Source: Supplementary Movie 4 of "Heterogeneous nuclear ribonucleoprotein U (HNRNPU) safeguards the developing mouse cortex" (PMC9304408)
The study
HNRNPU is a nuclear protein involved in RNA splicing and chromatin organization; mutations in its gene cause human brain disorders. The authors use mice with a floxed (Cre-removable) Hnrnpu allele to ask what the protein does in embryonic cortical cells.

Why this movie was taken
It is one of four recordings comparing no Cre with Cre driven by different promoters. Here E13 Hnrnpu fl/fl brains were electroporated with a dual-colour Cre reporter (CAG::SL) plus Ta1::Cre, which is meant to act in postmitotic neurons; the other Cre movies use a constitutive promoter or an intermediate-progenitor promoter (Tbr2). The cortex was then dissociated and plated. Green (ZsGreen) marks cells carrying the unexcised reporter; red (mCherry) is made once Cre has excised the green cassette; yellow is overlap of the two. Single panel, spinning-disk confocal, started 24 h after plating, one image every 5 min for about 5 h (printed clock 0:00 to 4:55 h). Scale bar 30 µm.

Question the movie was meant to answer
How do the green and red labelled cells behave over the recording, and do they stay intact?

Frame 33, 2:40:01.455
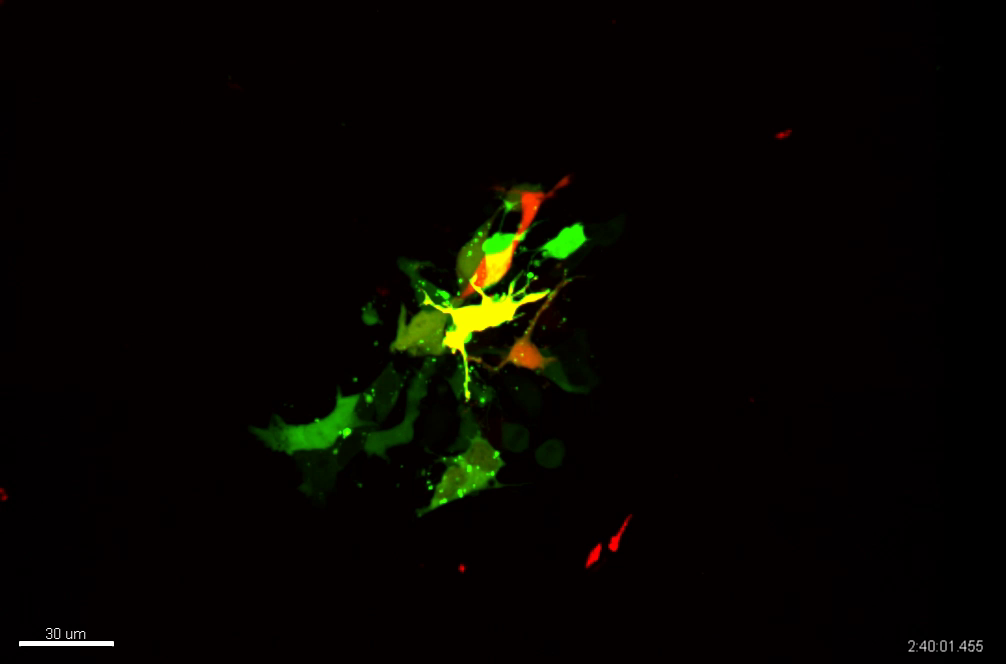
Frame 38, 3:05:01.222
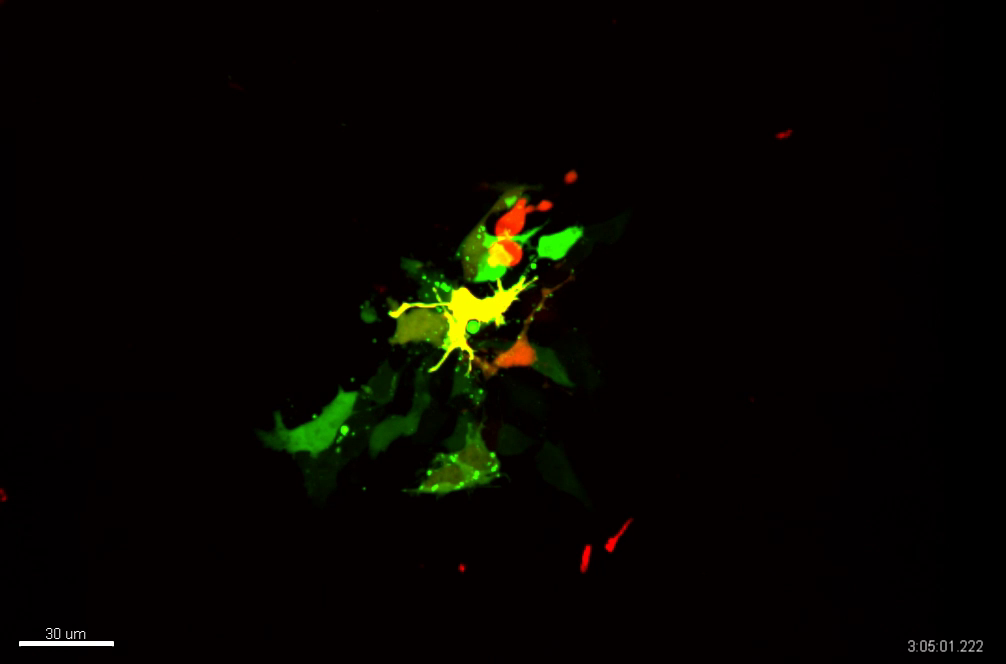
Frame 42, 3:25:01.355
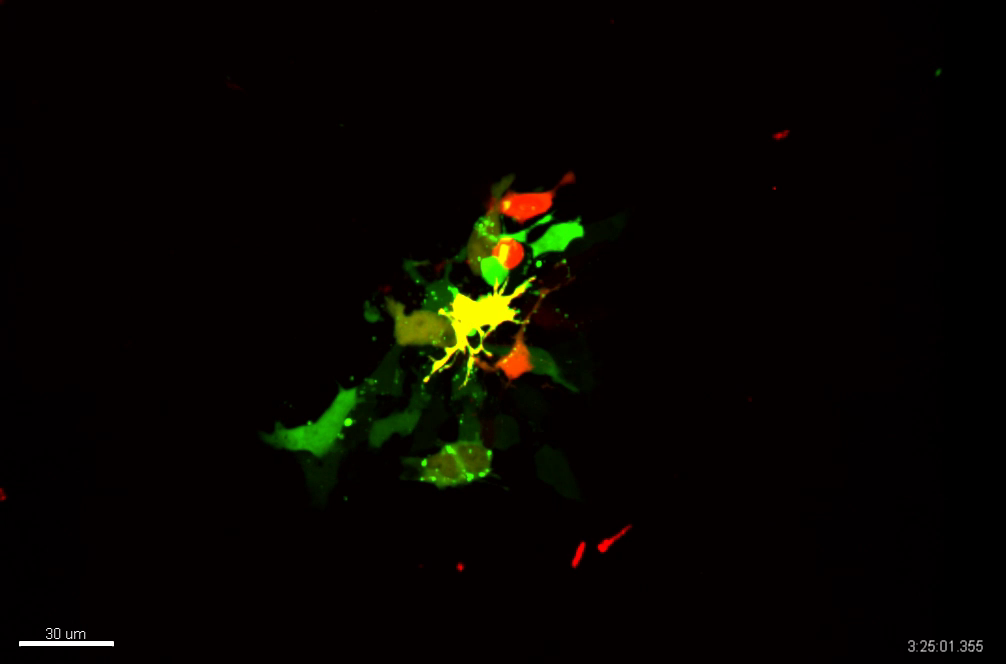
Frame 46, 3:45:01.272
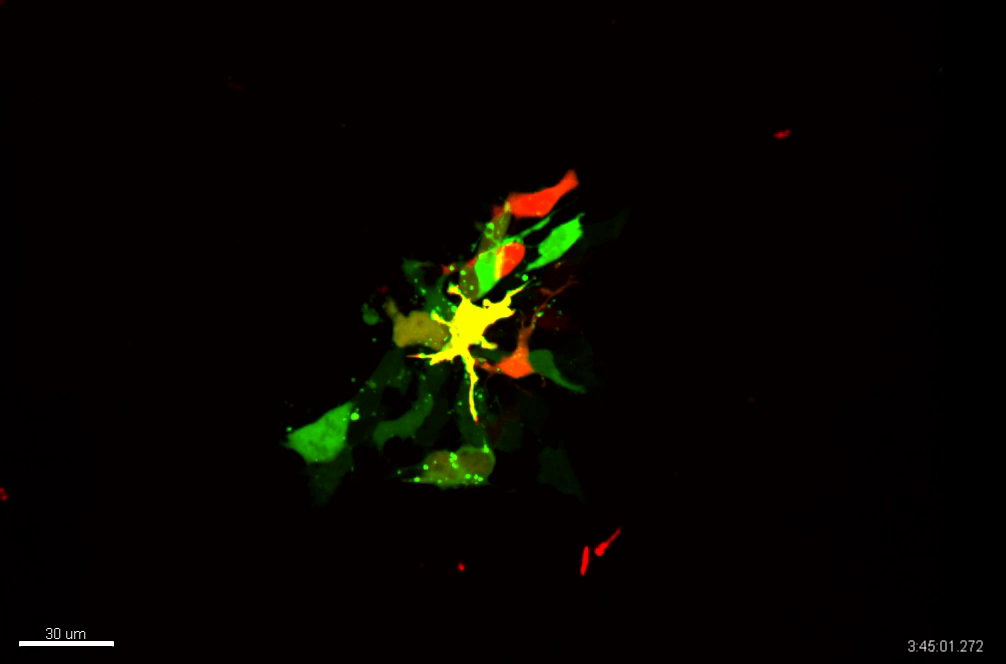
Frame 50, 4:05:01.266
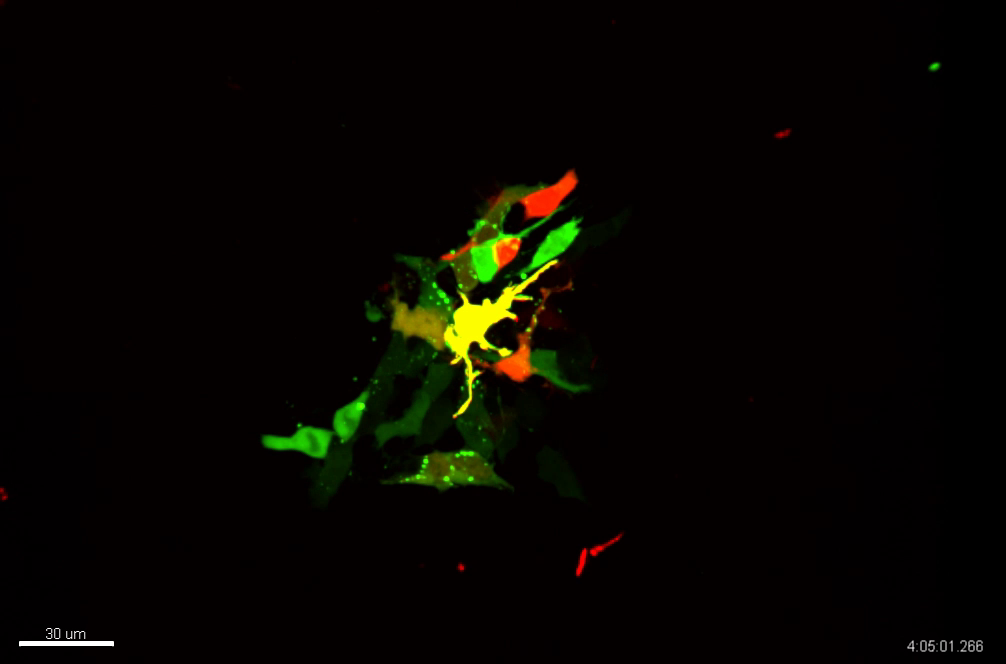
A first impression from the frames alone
A Ta1::Cre-recombined cell probably divides. A cell with strong mCherry and no obvious ZsGreen takes in its processes, compacts, furrows at 3:05 and gives two filled cells that re-spread and survive to 4:55. Ta1::Cre is meant to act in postmitotic neurons, so either the promoter fires in some progenitors, plasmid expression is leaky, or a cell can finish a last division after excision. This matters for reading the promoter comparison: some losses here could belong to cycling cells.

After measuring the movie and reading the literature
A supposedly post-dividing, Cre-marked cortical cell divides
In a culture where a "neuron-only" gene switch was used to delete Hnrnpu, one of four bright switched cells pulls in its processes and very probably splits in two, and both products last to the end of the movie, so the switch had probably marked at least one cell that was still dividing.

No nuclear, mitotic or identity marker exists in this movie, so division is judged from shape alone, and the result is one event among four bright mCherry-positive cells.

The paper uses Ta1::Cre as its postmitotic arm and links the milder losses there to lower sensitivity of neurons. The upper red cell in that arm very probably divides. For three hours it is a bipolar cell whose bulk slides along its lower process. It shortens from 36 to 21 µm in four frames, becomes a smooth oval at 3:00, furrows at 3:05, keeps a thin bridge at 3:10, and is two filled bodies from 3:15 to 4:55. Two ZsGreen cells in the field divide in the same way, one with visible dark chromosome-like bars.

Several measurements go against a simple reading. At frames 31-33 the cell is dumbbell-shaped and my mask splits, which leaves room for two stacked cells, although one body with a thin tail follows. Red is saturated and chromosomes cannot be seen. The daughters are unequal, 1109 and 783 px. Rounding also occurs without division: another red cell rounds and vanishes, and a no-Cre cell rounds and is lost from view. The mother is not free of green signal (57-69, against 0-2 in debris), and the cause, residual ZsGreen or bleed-through, is unresolved.

Why Cre was active is untested. Known Ta1 activity in dividing precursors is the likeliest cause: in PMC6863870, cortical cells recombined by Ta1-Cre are progenitors at 24 h, with pH3-positive members, and the ganglionic eminence is similar. Cells here were plated straight after electroporation and imaged 24 h later. Leaky plasmid expression remains possible.

Fig. 2J-L shows the event as one, a two-lobed and two red cells, unmarked and not discussed in the passages read. There is no second Ta1 movie. One red/green cell in the CAG movie probably splits, but its products stay round; none of about six bright cells sampled in the Tbr2 movie does.

What remains is narrow: at least one cell in the arm called postmitotic was probably still cycling. One cell says nothing about how common this is, nor whether it altered the survival comparison. It does not support the idea that losses in this arm were cycling cells, because this one survived, and it does not show that HNRNPU-null cells can divide, because protein was not measured. Staining mCherry cells for pH3, PAX6, TUBB3 and HNRNPU would settle it.

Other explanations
1. Two mCherry cells that stack and separate (about 0.07). For: dumbbell shape at frames 31-33, crowded projection, saturation. Against: by frame 34 only a thin tail remains above one body, which becomes a smooth oval at 37 before furrowing.
2. Apoptotic fragmentation (about 0.03). For: bleb and beaded process at 38. Against: two large filled bodies, re-elongation of the upper one, both present to 4:55.
3. Given division, leaky high-copy plasmid Cre in any progenitor (about 0.3 as the cause), against normal Ta1 activity in precursors (about 0.65). Nothing in the movie separates these.
4. Reporter mCherry without Cre (about 0.03). Against: no bright mCherry cells in the no-Cre movie and near zero in Fig. 2V.
5. Green bleed-through posing as mCherry: excluded, since red is saturated while green is weak.

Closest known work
Nearest: PMC6863870 (opened). Ta1-Cre plasmid electroporated into E14.5 mouse cortex preferentially labels apical intermediate progenitors; at 24 h labelled cells lack a basal process during mitosis and dividing ones are pH3-positive. Same: Ta1-Cre plasmid, two-colour reporter, mouse cortex, 24 h. Differs: wild-type, in vivo, fixed; construct identity unverified. Left as new: one live division of a Ta1::Cre-marked cell in Hnrnpu fl/fl culture, in an arm called postmitotic.
PMC8097690 (opened): same in lateral ganglionic eminence, with mitotic rounding and pH3 counts. It cites Gal 2006 and Stancik 2010 for Ta1 in short neural precursors; those two were not found or opened.
PMC8431824 (opened): no match for Ta1.
PMC10581386 (abstract opening only): HNRNPU in hindbrain differentiation; no such division in what I saw.

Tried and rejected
Chromosome shadow in the red cell: unreadable because of saturation and overlapping green cells.
mCherry mass balance: invalid because of saturation.
Automatic object count before 2:50: unreliable, as the mask splits at frames 31-33; judged by eye.
A second Ta1 mitosis: the left mCherry cell rounds at frames 9-11 and is gone at 12 (red pixels 277 to 0); no daughters seen, so detachment, death or defocus. Orange and yellow cells do not split.
Tbr2 movie: no split in every-4th-frame views; late fading suggests focus loss.
CAG movie: a probable split, but its products stay spherical, so division and death are not separated.
No-Cre movie: a bright cell rounds and is then lost from view, so rounding alone is not used as evidence.

